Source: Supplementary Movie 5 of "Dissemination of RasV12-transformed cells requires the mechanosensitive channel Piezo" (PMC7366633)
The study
The authors switch on oncogenic RasV12 in intestinal stem cells and enteroblasts of the adult fly midgut (esg-ts driver, induced by shifting flies to 29 °C), follow how these cells behave in the tissue, and test what the mechanosensitive channel Piezo does in them.

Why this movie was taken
It is part of the live description of RasV12 cell behaviour. A posterior midgut, dissected from a fly after 2 days of induction, is kept in culture medium and filmed by confocal microscopy. The RasV12-expressing cells also express Lifeact-mRFP (red), which labels filamentous actin. The driver also carries GFP, but only red is evident in the frame checked. It is a single panel; each frame is a projection of a 21 µm stack. Methods give one stack per minute; the movie covers 2 h 16 min, with a printed clock. Scale bar 10 µm. A title card opens the file, and an arrowhead and an arrow are added by the authors.

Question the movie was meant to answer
How do the shape, position and filamentous actin signal of a RasV12 cell in the posterior midgut change over time, if at all?

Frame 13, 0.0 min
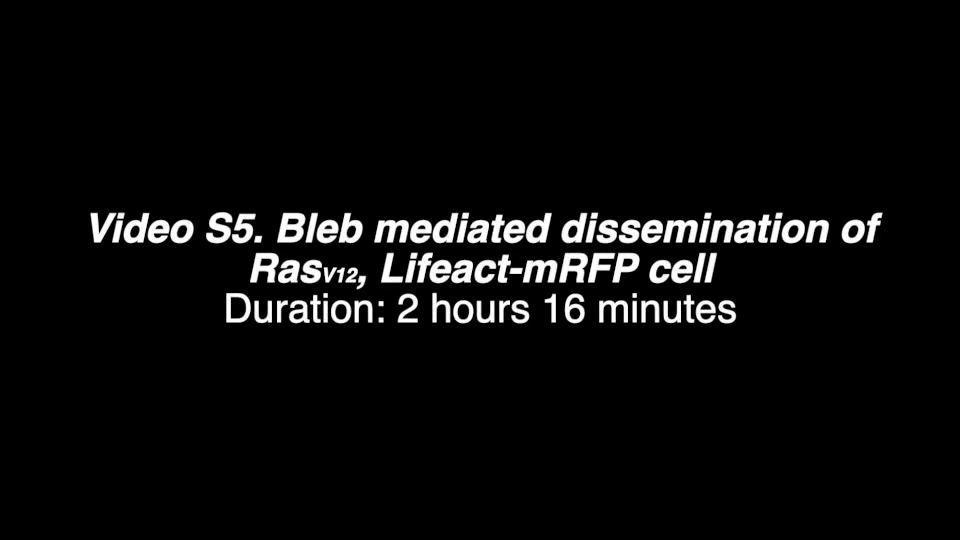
The adult fly posterior midgut is a one-layered epithelium of absorptive enterocytes and scattered enteroendocrine cells, with small intestinal stem cells and enteroblasts at its base, against the basement membrane and the visceral muscle outside it. Normally stem cells divide to renew the gut, and their progeny differentiate and integrate into the epithelium, although progenitors can extend processes and move to some extent. Here the esg driver has forced RasV12 into these progenitors for two days. Constitutively active Ras signals through MAPK and other effectors, which can drive growth and also remodel adhesion and the actomyosin cortex. Lifeact-mRFP, made in the same cells, reports where their actin filaments lie, so neighbouring enterocytes and muscle should remain dark.

The test is whether a transformed cell changes shape or place. A bleb would begin as a rounded, actin-poor bulge where pressure detaches membrane from cortex, then regain cortical actin and retract or carry the cell forward; a lamellipodium would instead be actin-rich from the start.

No cell is visible yet: this frame is a title card, and its words "bleb mediated dissemination" are the authors' interpretation, to be checked against the coming frames. The state of the tissue therefore remains unknown.

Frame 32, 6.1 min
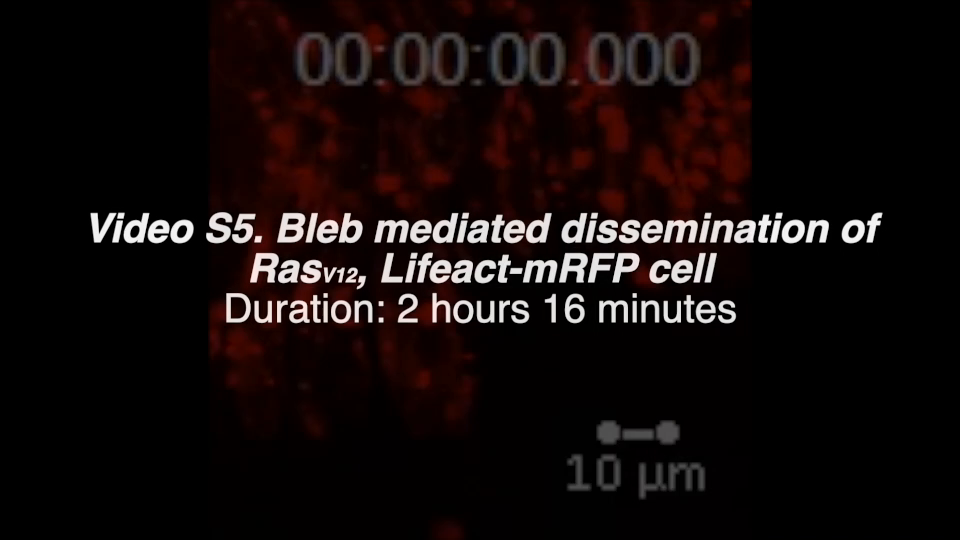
The RasV12 progenitors now come into view, already numerous after two days of induction. Lifeact-mRFP marks many compact patches, some alone and some crowded together, with dark gaps between them where unlabelled enterocytes probably lie. Most patches are only a few micrometres across, so they could be small progenitors or actin-rich parts of larger ones; the projection also stacks cells from different depths. Crowding alone does not show Ras-driven proliferation: in the same authors' control gut, filmed without RasV12, labelled progenitors are also numerous and locally packed, and no division is caught here.

The labelled tissue gives way to a largely dark region, probably outside the gut or out of the imaged depth, and one small patch lies apart within it. It could be a cell that has left the epithelium, a fragment, or another part of the gut.

The clock reads zero, so this is the starting state: no shape change or movement can be judged yet, and the fade from the title card makes actin levels unreadable.

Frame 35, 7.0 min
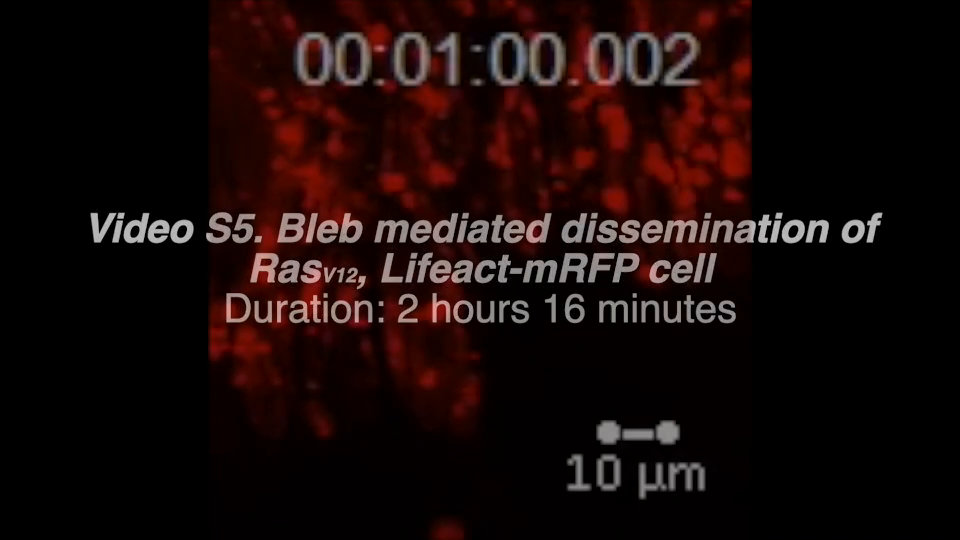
The gut wall is already creeping in this first minute of tissue time, and it carries its RasV12 cells with it. Patches in the lower, tapering part shift together by about 1 to 1.5 µm, those above them by nearly 1 µm and the crowded group by under half a micrometre, while the isolated patch beyond the tissue edge stays put. Neighbours keep their outlines and spacing and no protrusion or detachment is clear, so this is transport by the wall rather than crawling. The apparent gain in Lifeact-mRFP comes from the title fading out, so it does not report actin assembly.

One minute is short even for a motile cell. In other cells, small blebs often swell in seconds and retract within a minute or two, so one stack per minute could miss them; only large or persistent ones would be followed reliably.

Fainter, roughly parallel streaks now show between the patches. They may be stretched progenitors or their thin processes, as progenitors in the authors' control gut also lie elongated and roughly parallel across the tube, or out-of-focus cells following folds of the gut wall.

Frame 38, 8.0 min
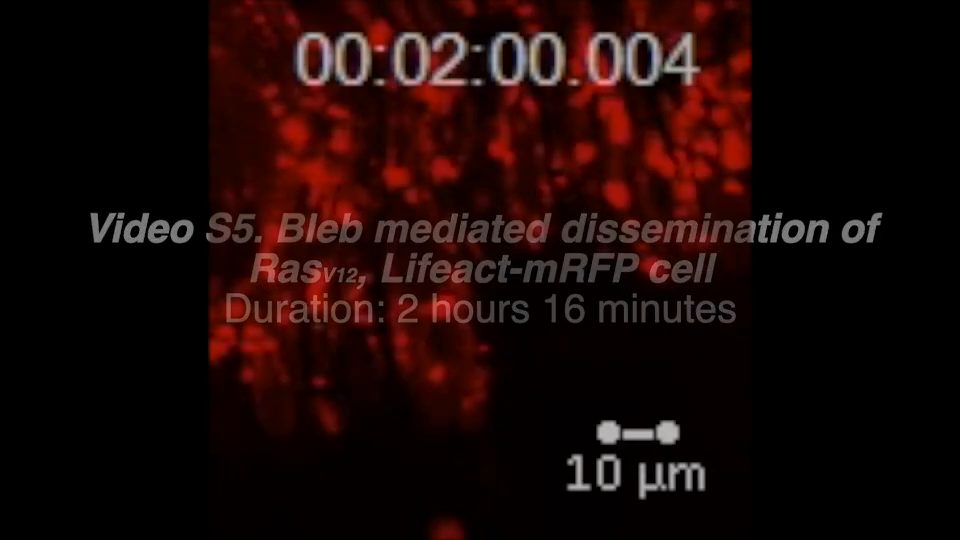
The gut wall keeps carrying its RasV12 cells along at two minutes of tissue time. Over this minute the patches in the lower, tapering part move together by about 1.5 µm, mostly sideways, while the crowded group across the tissue moves about 1 µm or slightly more in a different direction, and the isolated patch beyond the edge does not move. Neighbouring patches keep their spacing and rounded or oblong outlines, and no cell shows a convincing bulge, actin-rich protrusion or detachment. Because neighbours move as groups, this is better explained by the gut wall deforming than by each cell crawling. Slight visceral muscle contraction or settling of the dissected gut could do this, but muscle is unlabelled, so neither can be shown.

The faint parallel streaks persist, so they are stable structures, though still not identifiable as cell processes. The title is still fading, so the stronger Lifeact-mRFP signal again says nothing about actin assembly.

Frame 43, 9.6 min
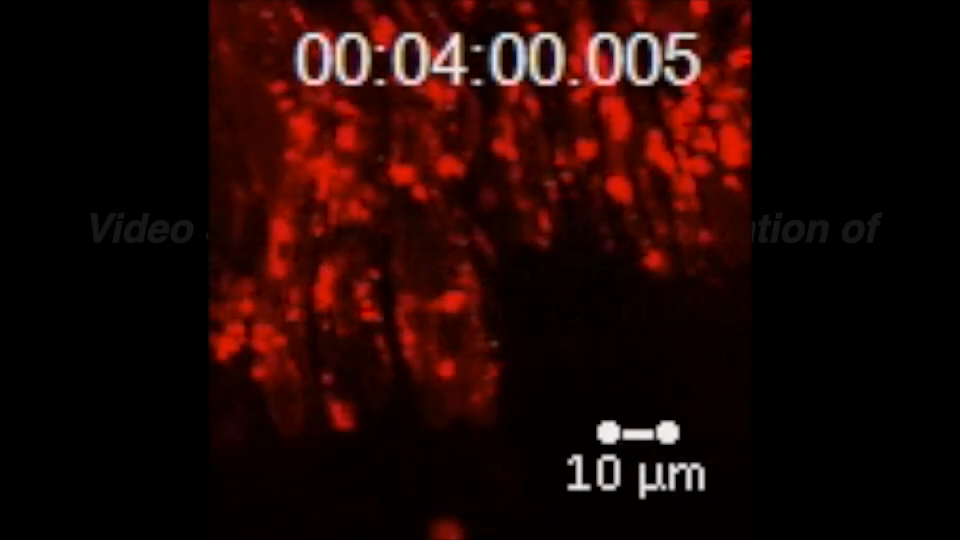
The gut wall is still carrying its RasV12 cells along, and no single cell has clearly set off on its own. Over these two minutes, patches in the lower, tapering part of the tissue move together by nearly 2 µm, those above them by roughly 1 µm, and the crowded group across the tissue by about 1 µm or less and in a different direction. The isolated patch beyond the edge stays put. This graded, diverging shift points to the wall stretching or relaxing unevenly, probably through residual muscle tone or settling after dissection, rather than to crawling or stage drift. Any later migration must therefore be judged against neighbouring cells.

With the title nearly gone, Lifeact-mRFP in the lower tissue shows an actin-rich rim and a cross-band around a dimmer interior. This could be the cortex of one larger cell or several small progenitors around an unlabelled enterocyte. Because the title covered part of it before, its emergence is not evidence of new actin or a bleb.

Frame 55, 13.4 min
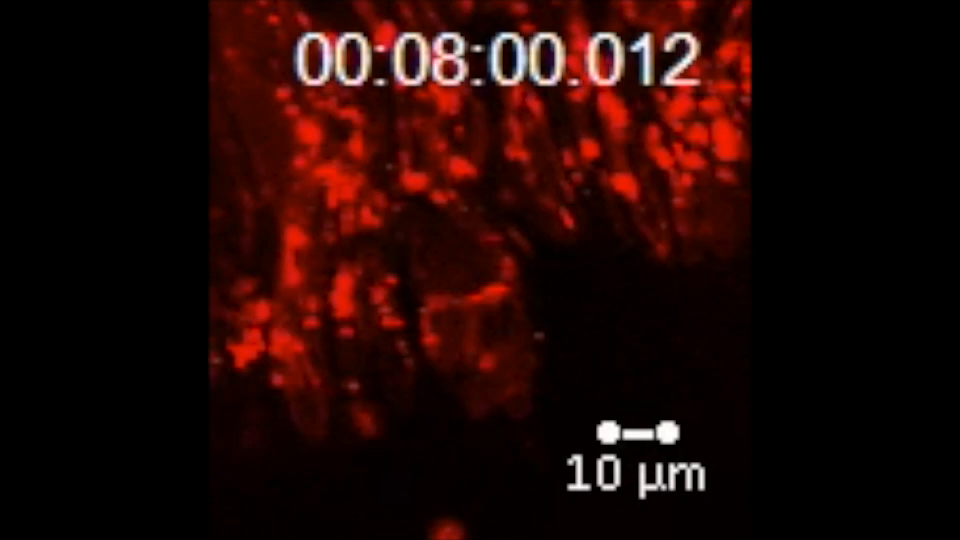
The gut wall is deforming faster and less evenly, carrying its RasV12 cells with it. Over these four minutes the tissue with the actin-rich cross-band moves about 7 µm, roughly half of that in the last minute. Its neighbours move only 2 to 4 µm, the crowded group across the tissue about 1 µm or less, and the isolated patch not at all. The dark gap beside the banded region widens accordingly. The band and the small patch beneath it travel together, so they are probably riding one piece of wall; residual visceral muscle contraction or relaxation could pull it, though muscle is unlabelled.

The band itself changes from a blunt patch with a thin arm into a longer, slimmer, tilted line. Stretching of a cell or its actin-rich border would explain this, but so would rotation of the tissue. Lifeact-mRFP dims in several patches near the tissue edge, more likely because they leave the imaged depth than because actin disassembles. No cell convincingly blebs or detaches.

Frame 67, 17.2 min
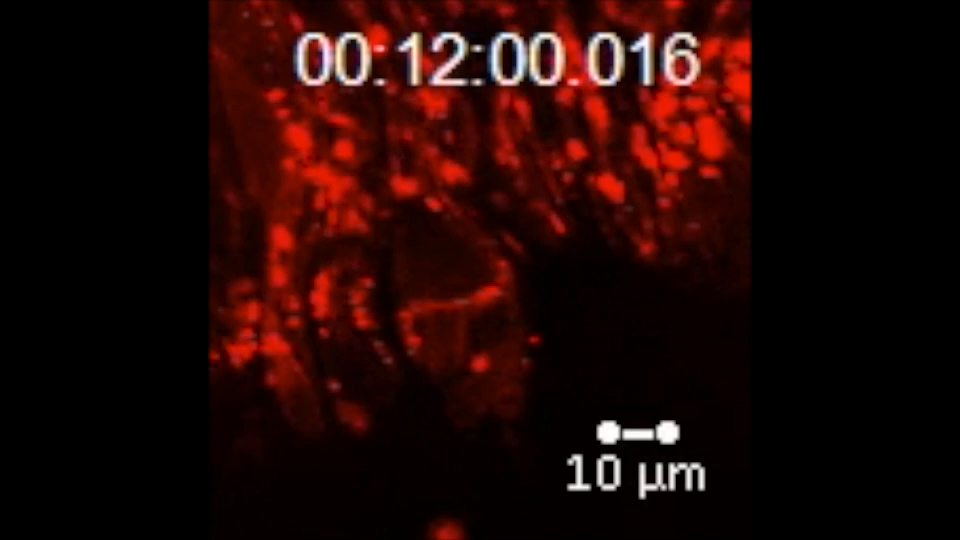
The gut wall reverses direction: the lower tissue that had been swinging outward now moves back, and the whole labelled tissue, crowded group included, shifts the same way with its RasV12 cells. It is nearly still in the first minute and fastest in the last. The crowded group, almost stationary before, moves about 2.5 µm; the patches beside the banded region move nearly 4 µm, back past where they were before the swing. The isolated patch stays put, arguing against stage drift. A swing and return fits visceral muscle contracting and relaxing, or elastic recoil, better than one-way settling; gut muscle does contract in culture, and others add a drug to damp it (PMC9450890).

The Lifeact-mRFP band is being drawn out: one end travels about 3.5 µm and the other about 1 µm, so it becomes roughly 2 µm longer and thinner. Unequal pulling on a continuous actin-rich border would do this, though tilt of a curved wall could too. The dim compartment above it is better outlined, consistent with a large cell bordered by labelled ones.

At the lower free end a dim, rounded lobe pokes out by about 2 µm at 11 to 12 min on the clock. A bleb would start as such an actin-poor bulge, but the wall is moving fastest then, so a weakly labelled cell tilting into view is also possible. A speck about 1 µm across, visible on and off at the free edge since about 7 min, stays with this tissue.

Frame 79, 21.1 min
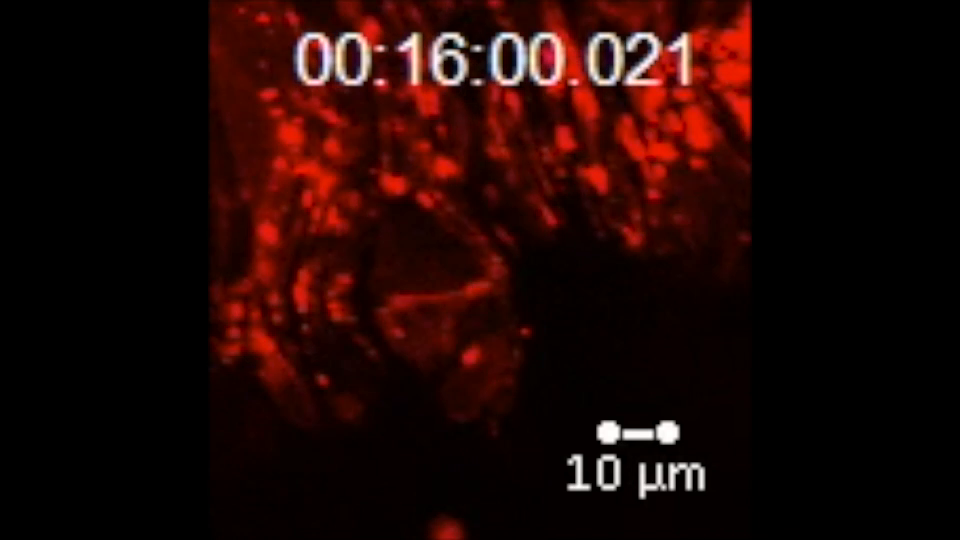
The gut wall keeps creeping, again carrying its RasV12 cells at unequal rates. The crowded group moves up to about 3 µm, the patches beside the banded region about 3 µm and those beyond the dim compartment about 1 to 2 µm, all in much the same direction, while the isolated patch stays put. This still fits tissue deformation, probably from muscle tone or recoil, better than crawling.

The Lifeact-mRFP band lengthens by about 2 µm more and straightens, as one end travels nearly twice as far as the other. An actin-rich border pulled taut would behave this way, though tilt remains possible.

The dim lobe that poked out at the lower end broadens into a rounded profile some 10 µm across with a faint rim, then holds its length. A large bleb rebuilding its cortex could look like this, but so could a weakly labelled cell coming further into the imaged depth. The edge speck persists and moves about 2 µm with the tissue beside it, so it is probably attached rather than floating debris.

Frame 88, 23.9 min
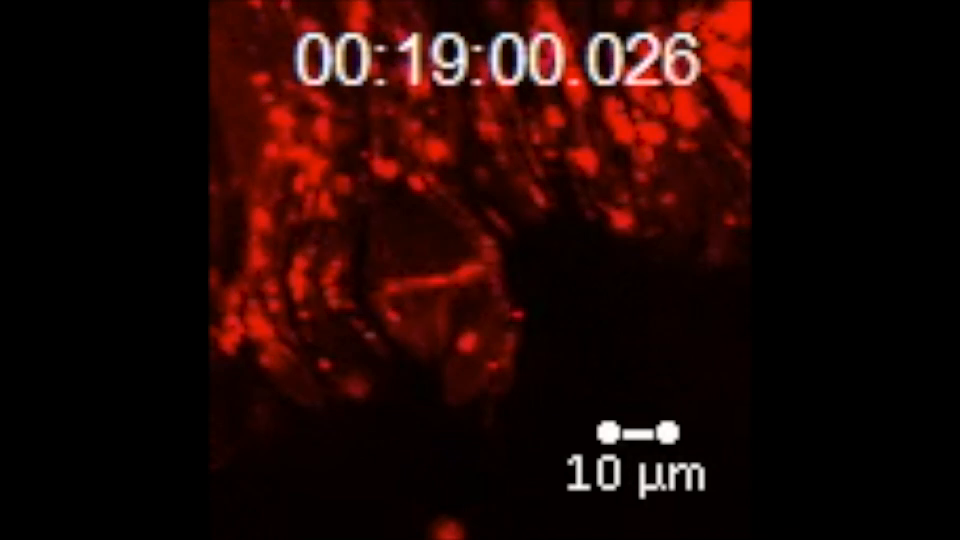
The gut wall now moves almost as one sheet, still carrying its RasV12 cells rather than showing them crawl. Over three minutes, the crowded group and the patches beyond the dim compartment all shift about 3 µm in nearly the same direction, at a fairly steady 1 µm per minute. The banded region moves about 2 to 3.5 µm. The isolated patch again stays put, so this is tissue creep, probably settling or slow relaxation of muscle tone.

The Lifeact-mRFP band stops lengthening but tilts further, because one end still outpaces the other. Its border is therefore no longer being visibly stretched, and rotation of the tissue explains the remaining change.

The rounded lobe below it keeps roughly its size and travels with its neighbours. Persistence without growth or retraction weakens the case for an active bleb and favours a weakly labelled cell coming into view. The edge speck also rides along, and a small actin-rich spot becomes clear within the lobe, too briefly to interpret.

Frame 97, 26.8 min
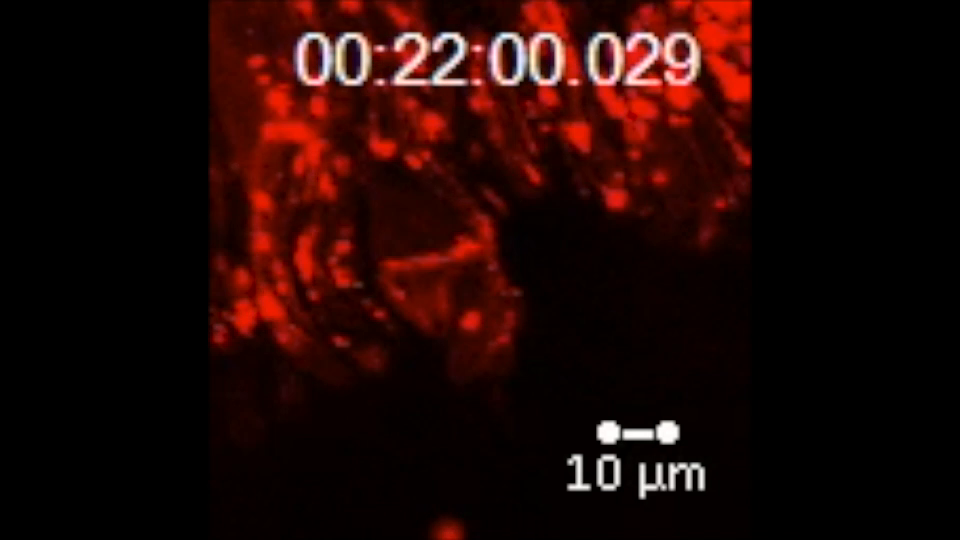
The gut wall creeps on almost as one sheet, now speeding up. RasV12 cells in the crowded group, beside the dim compartment and in the banded region all move about 3.5 to 4 µm in nearly the same direction, fastest in the last minute, while the isolated patch stays put. The cells keep their spacing, so this remains passive transport, probably from muscle tone or recoil, with no convincing crawling.

Both ends of the Lifeact-mRFP band now travel equally, so its tilting has stopped. Signal thickens where the band meets the free edge and spreads up that rim. Actin could be gathering at this corner as its borders bear tension, but curved wall entering the projection would look similar.

The edge speck is still there but no longer stands out beyond the border: it lies against the edge, in line with other small actin-rich specks that now show along it. It is therefore a lasting part of this border, or attached to it, rather than a bleb or passing debris. The rounded lobe below neither swells nor clearly retracts, and its actin-rich spot persists and rides along, so it is a lasting feature of that cell or of a small one overlying it.

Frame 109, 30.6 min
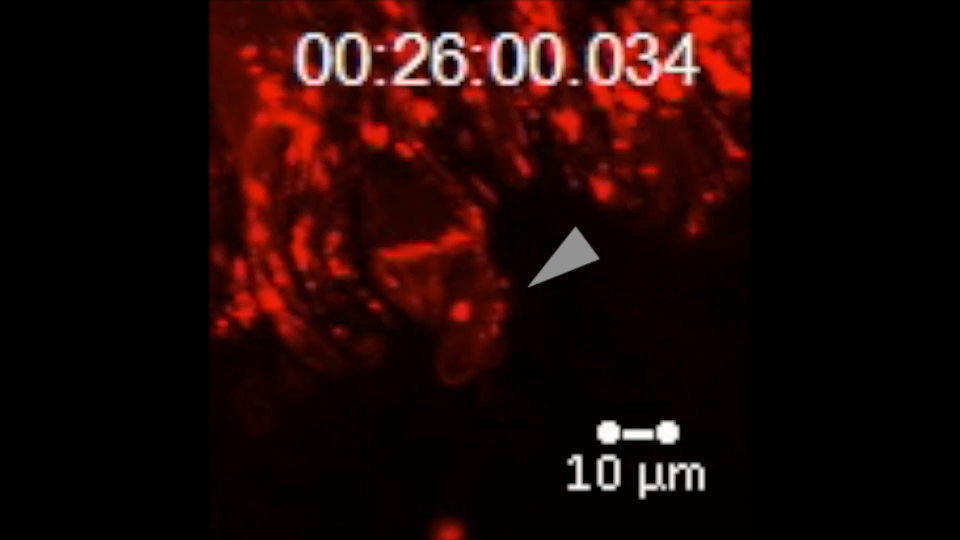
The transformed tissue's creep slows while its free edge makes a quick local outgrowth. RasV12 cells in the crowded group and banded region shift about 2 to 3 µm together, mostly in the first two minutes, and the isolated patch stays put, so passive transport still explains their movement.

The lower lobe behaves differently. Between 22 and 23 min on the clock its tip extends about 2 µm relative to the nearby actin-rich spot, and by 25 to 26 min Lifeact-mRFP outlines it as an oval about 6 by 8 µm with a thin rim around a dark interior. Rapid extension of an actin-poor tip followed by a rim is what a bleb rebuilding its cortex would do. Curved wall coming into focus could mimic this, since the tissue is moving in that minute and other faint profiles along the margin also sharpen, so one such step is not yet proof.

The authors' arrowhead marks the free edge above this oval. Small actin-rich specks line that border and ride with it, but no clear bulge has grown there yet, and no cell detaches.

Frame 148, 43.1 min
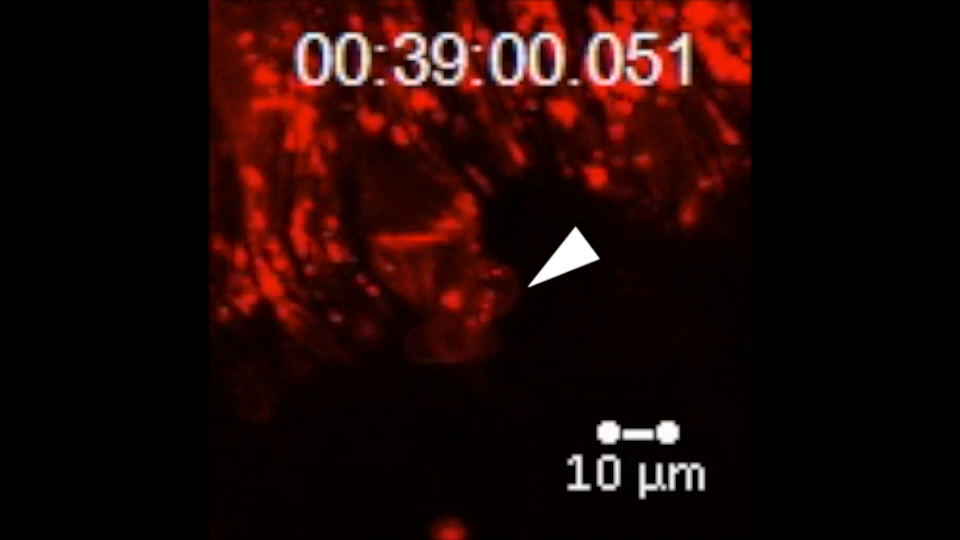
The marked RasV12 tissue now bulges repeatedly at its free edge, at two sites, in the way blebs do. Near the arrowhead, a small dim profile at 28 to 31 min on the clock flattens by 32 min; a larger one then springs out about 4 µm between 33 and 36 min, gains a thin Lifeact-mRFP rim by about 37 min and has drawn back roughly 2 µm by 39 min. At the lower end, the oval first shortens by 2 to 3 µm; at 30 min a faint arc jumps out beyond it by nearly 3 µm within one minute and carries a clear rim around a dark interior by 32 min. A second faint lobe then spreads from its side away from the arrowhead at 38 to 39 min, leaving a flattened outline about 15 µm wide.

Fast growth of a dim bulge, then a rim, then slower return is expected when pressure pushes membrane off its actin cortex and the cortex rebuilds beneath it; an actin-rich lamellipodium fits less well. Tissue creep slows to about 2 to 3 µm in 13 min, and labelled edges elsewhere show no such jumps, so passive transport or a general focus shift cannot easily explain these changes. No bulge has detached, and whether one cell owns both sites is unclear.

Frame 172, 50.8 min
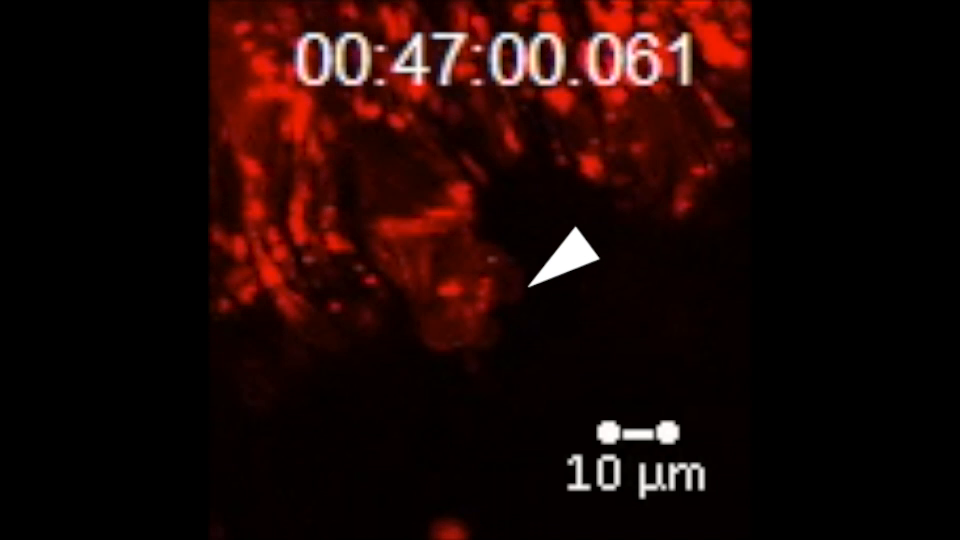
The marked RasV12 tissue keeps remodelling its free edge, with one bulge flattening and another replacing it while the lower lobe draws in. The lower lobe, broad and flat until about 41 min on the clock, narrows by 2 to 3 µm and rounds up by 47 min, gaining Lifeact-mRFP signal. A bleb rebuilding its contractile cortex would do this, but so would a lobe turning or entering better focus. Its tip also recedes about 2 µm, most of which is tissue creep, since the band and actin-rich spot shift similarly.

By the arrowhead, the dim bulge extends along the edge toward the band by 43 min and has flattened by 45 min, about 4 µm back from its greatest reach. A new, even dimmer bulge then steps out about 2 µm at 46 min, and more by 47 min. These are therefore successive bulges at one site rather than a single one that never left. Each takes some ten minutes to draw back, slower than the one to two minutes usual for bleb retraction (PMC4632591).

Faint actin streaks fan from the band toward the lobe throughout. They could be cables transmitting tension, or folds of cell surface.

